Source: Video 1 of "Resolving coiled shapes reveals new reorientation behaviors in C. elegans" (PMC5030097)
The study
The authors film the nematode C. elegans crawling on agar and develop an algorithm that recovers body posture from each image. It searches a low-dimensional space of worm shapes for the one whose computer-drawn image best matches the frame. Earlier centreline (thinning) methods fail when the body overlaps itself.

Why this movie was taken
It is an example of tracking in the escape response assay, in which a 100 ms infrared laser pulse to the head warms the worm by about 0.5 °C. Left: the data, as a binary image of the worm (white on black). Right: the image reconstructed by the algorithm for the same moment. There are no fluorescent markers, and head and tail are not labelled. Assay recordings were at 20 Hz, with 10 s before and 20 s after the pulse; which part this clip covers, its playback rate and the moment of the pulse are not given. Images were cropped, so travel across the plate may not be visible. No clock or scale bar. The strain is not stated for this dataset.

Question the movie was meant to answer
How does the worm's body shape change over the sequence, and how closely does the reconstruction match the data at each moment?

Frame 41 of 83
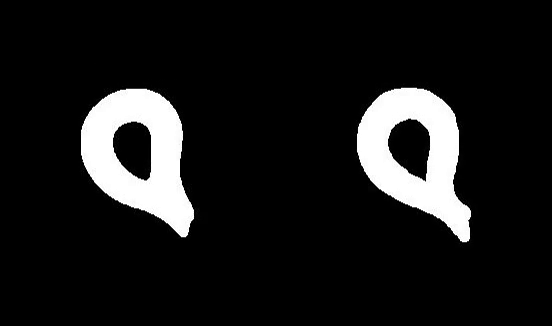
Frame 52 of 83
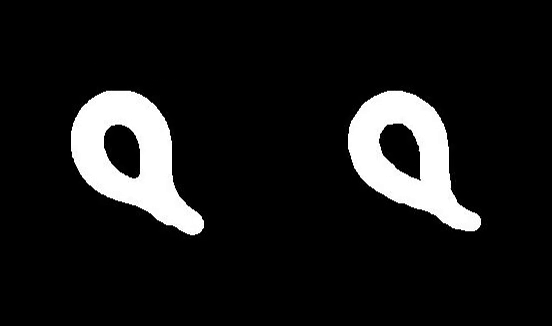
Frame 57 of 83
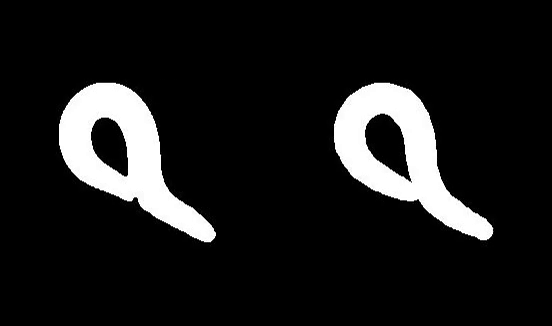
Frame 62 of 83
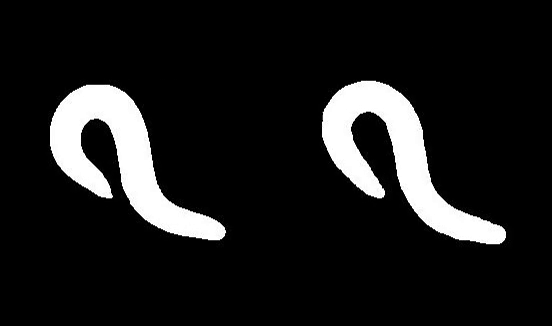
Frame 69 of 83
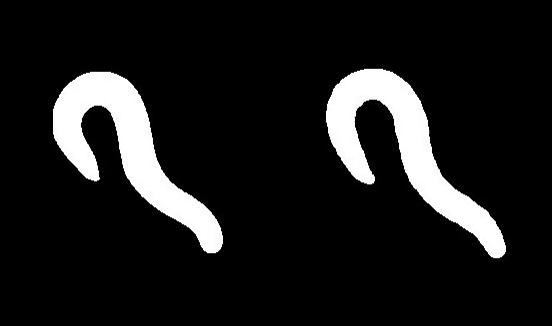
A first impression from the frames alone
The next crawling bend starts at the head before the deep turn has opened. Seen: the presumed head veers outward, opposite to the loop, while the trunk is still closed on itself (about 50-57). The opposite bend stays after the tail comes free at 59. Inference: the head oscillator restarts, or never stops, while trunk muscle still carries the one-sided turn, so exit from the turn may be a new wave pushing in behind it rather than a stop followed by a restart. The tail could initially have deflected the head, but that does not explain why the bend persists and deepens after release.

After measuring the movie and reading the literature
Worm's head starts next bend inside its loop
In three of three deep turns examined, a worm still curled into a closed loop had already bent its head the opposite way, and that bend then moved backwards along the body; the source paper already says the body wave progresses during the turn.

What could not be tested comes first: no turn without self-contact was available, and in none of three turns did the head reverse before touching the body. The movies show shape only, not neurons or muscle.

An escaping worm turns by curling until its head meets its own body, then crawling out. The first reader saw the head bend outward before the loop had opened and proposed a new wave pushing in behind the turn.

The shape is real. The loop is closed from frame 26 to 58. Fitted outlines show the neck bent opposite to the turn, about +5 to +6 radians per body length at frames 50-54, while the mid-body is at -9 to -10. Forbidding that bend makes the fit four times worse at frame 54, and after release an independent midline shows it too. Two details change. The bend begins earlier than frame 50: the best fit says 27-28 at the tip, but the silhouettes are firm only from about 34-38. And it does not deepen after release; it peaks at 54-56, then weakens while moving from 20% to 42% of body length.

The same order, head then neck, well before opening, occurs in one measured turn of each other movie, so 3 of 3. In Video 2 the head crosses over its body and still bends outward, so being turned aside is not necessary.

Wave or contact response? In-turn head curvature was already falling before contact, clearly in the main movie and Video 2, but in Video 3 by only one or two frames. Against an independent rhythm, the sign change follows loop closure in 3 of 3 turns, within two frames in two of them. I therefore hold the travelling-bend description at about 85%, but an ongoing rhythm not mainly started by contact at about 65%. A restart only at exit is unlikely.

The source paper already states the main point: the body wave progresses even during the turn. Its averaged mode curves show the head mode reversing while the turning mode is high, and Fig 4B stills show the head out beyond a closed loop. Fig 3C, though, shows the wave phase nearly flat for part of the turn. The Discussion also raises the body as a guide. PMC3614513 described the bend moving backwards while the head slides along the body; PMC7338056 shows longer, deeper bending cycles in turns. What is left is frame timing in three turns, which does not settle the role of touch. Ordinary and already reported.

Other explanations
1. Contact triggers or guides the outward bend. For: sign change follows closure in 3 of 3 turns, within 1-2 frames in 2 of 3; in the main movie the head runs along the same side of the tail without crossing; the source Discussion suggests the worm uses its body as a 'guide'. Against: partial uncurling before contact (clear in 2 of 3); Video 2's head crosses; the bend persists and travels after release. About 30% as main cause; more likely than not as a contributor to timing.
2. Stop, then restart of the head on exit. Against: the bend is present and moving well before opening in 3 of 3, so a restart only at exit is unlikely, about 4%. The head cycle is slower in the turn than after it (main: outward phase about 27-64, next inward phase about 64-81; onset of the first uncertain), so slowing is possible, stopping not seen.
3. Merged-silhouette fitting artefact. For the tip onset at 27-32 this is live: the fit is only 7-11% better than one without the bend. For the bend at 54-63 about 1%.

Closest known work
PMC5030097 (source, passages and figures opened): nearest; same claim in mode terms, same assay. Left over: frame timing of head reversal against contact and opening, in 3 turns.
PMC3614513 (opened, passages): on resuming forward movement a steep ventral head bend is 'propagated posteriorly along the body' while 'the head usually slides along the ventral side'; 86% of wild-type touch. Same sequence; no timing of the outward bend in passages read.
PMC7338056 (opened, passages): curvature kymographs of turns show 'longer cycles to complete body bending and larger body curvature', matching the slow cycle here; aimed at circuits.
PMC11326294 (opened, passages): head-steering neurons propagate head-curvature information through reorientations; the neural side missing here; no loop-opening timing in passages read.
PMC11057871 (opened, passages): publishes a kymogram of the source's escape video; aimed at forces.
PMC7014571: seen in search only, not opened.

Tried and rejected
Trend extrapolation to decide on contact: zero at frame 31.6 or 41.8 depending on window, not decisive. Fit with the outward bend forbidden: decisive from 54, moderate at 38-50, weak at 28-32, so the exact onset first reported (22 frames early) is now given as a range; it caps only the front four coefficients, so it is a partial test. Fit is poorer in Video 2 frames 26-36 (residual about 280-320, against 175-235 before), after the reversal. The paper's own reconstruction was not used: it overlaps the body more than the data do (about 8,670 vs 9,230 px). Outline midline fails when the loop closes (Video 3 frames 227-229). Curvature of the first 3-4% is unconstrained and ignored. Deepening after release: rejected. Times in seconds not used; playback rate unknown.

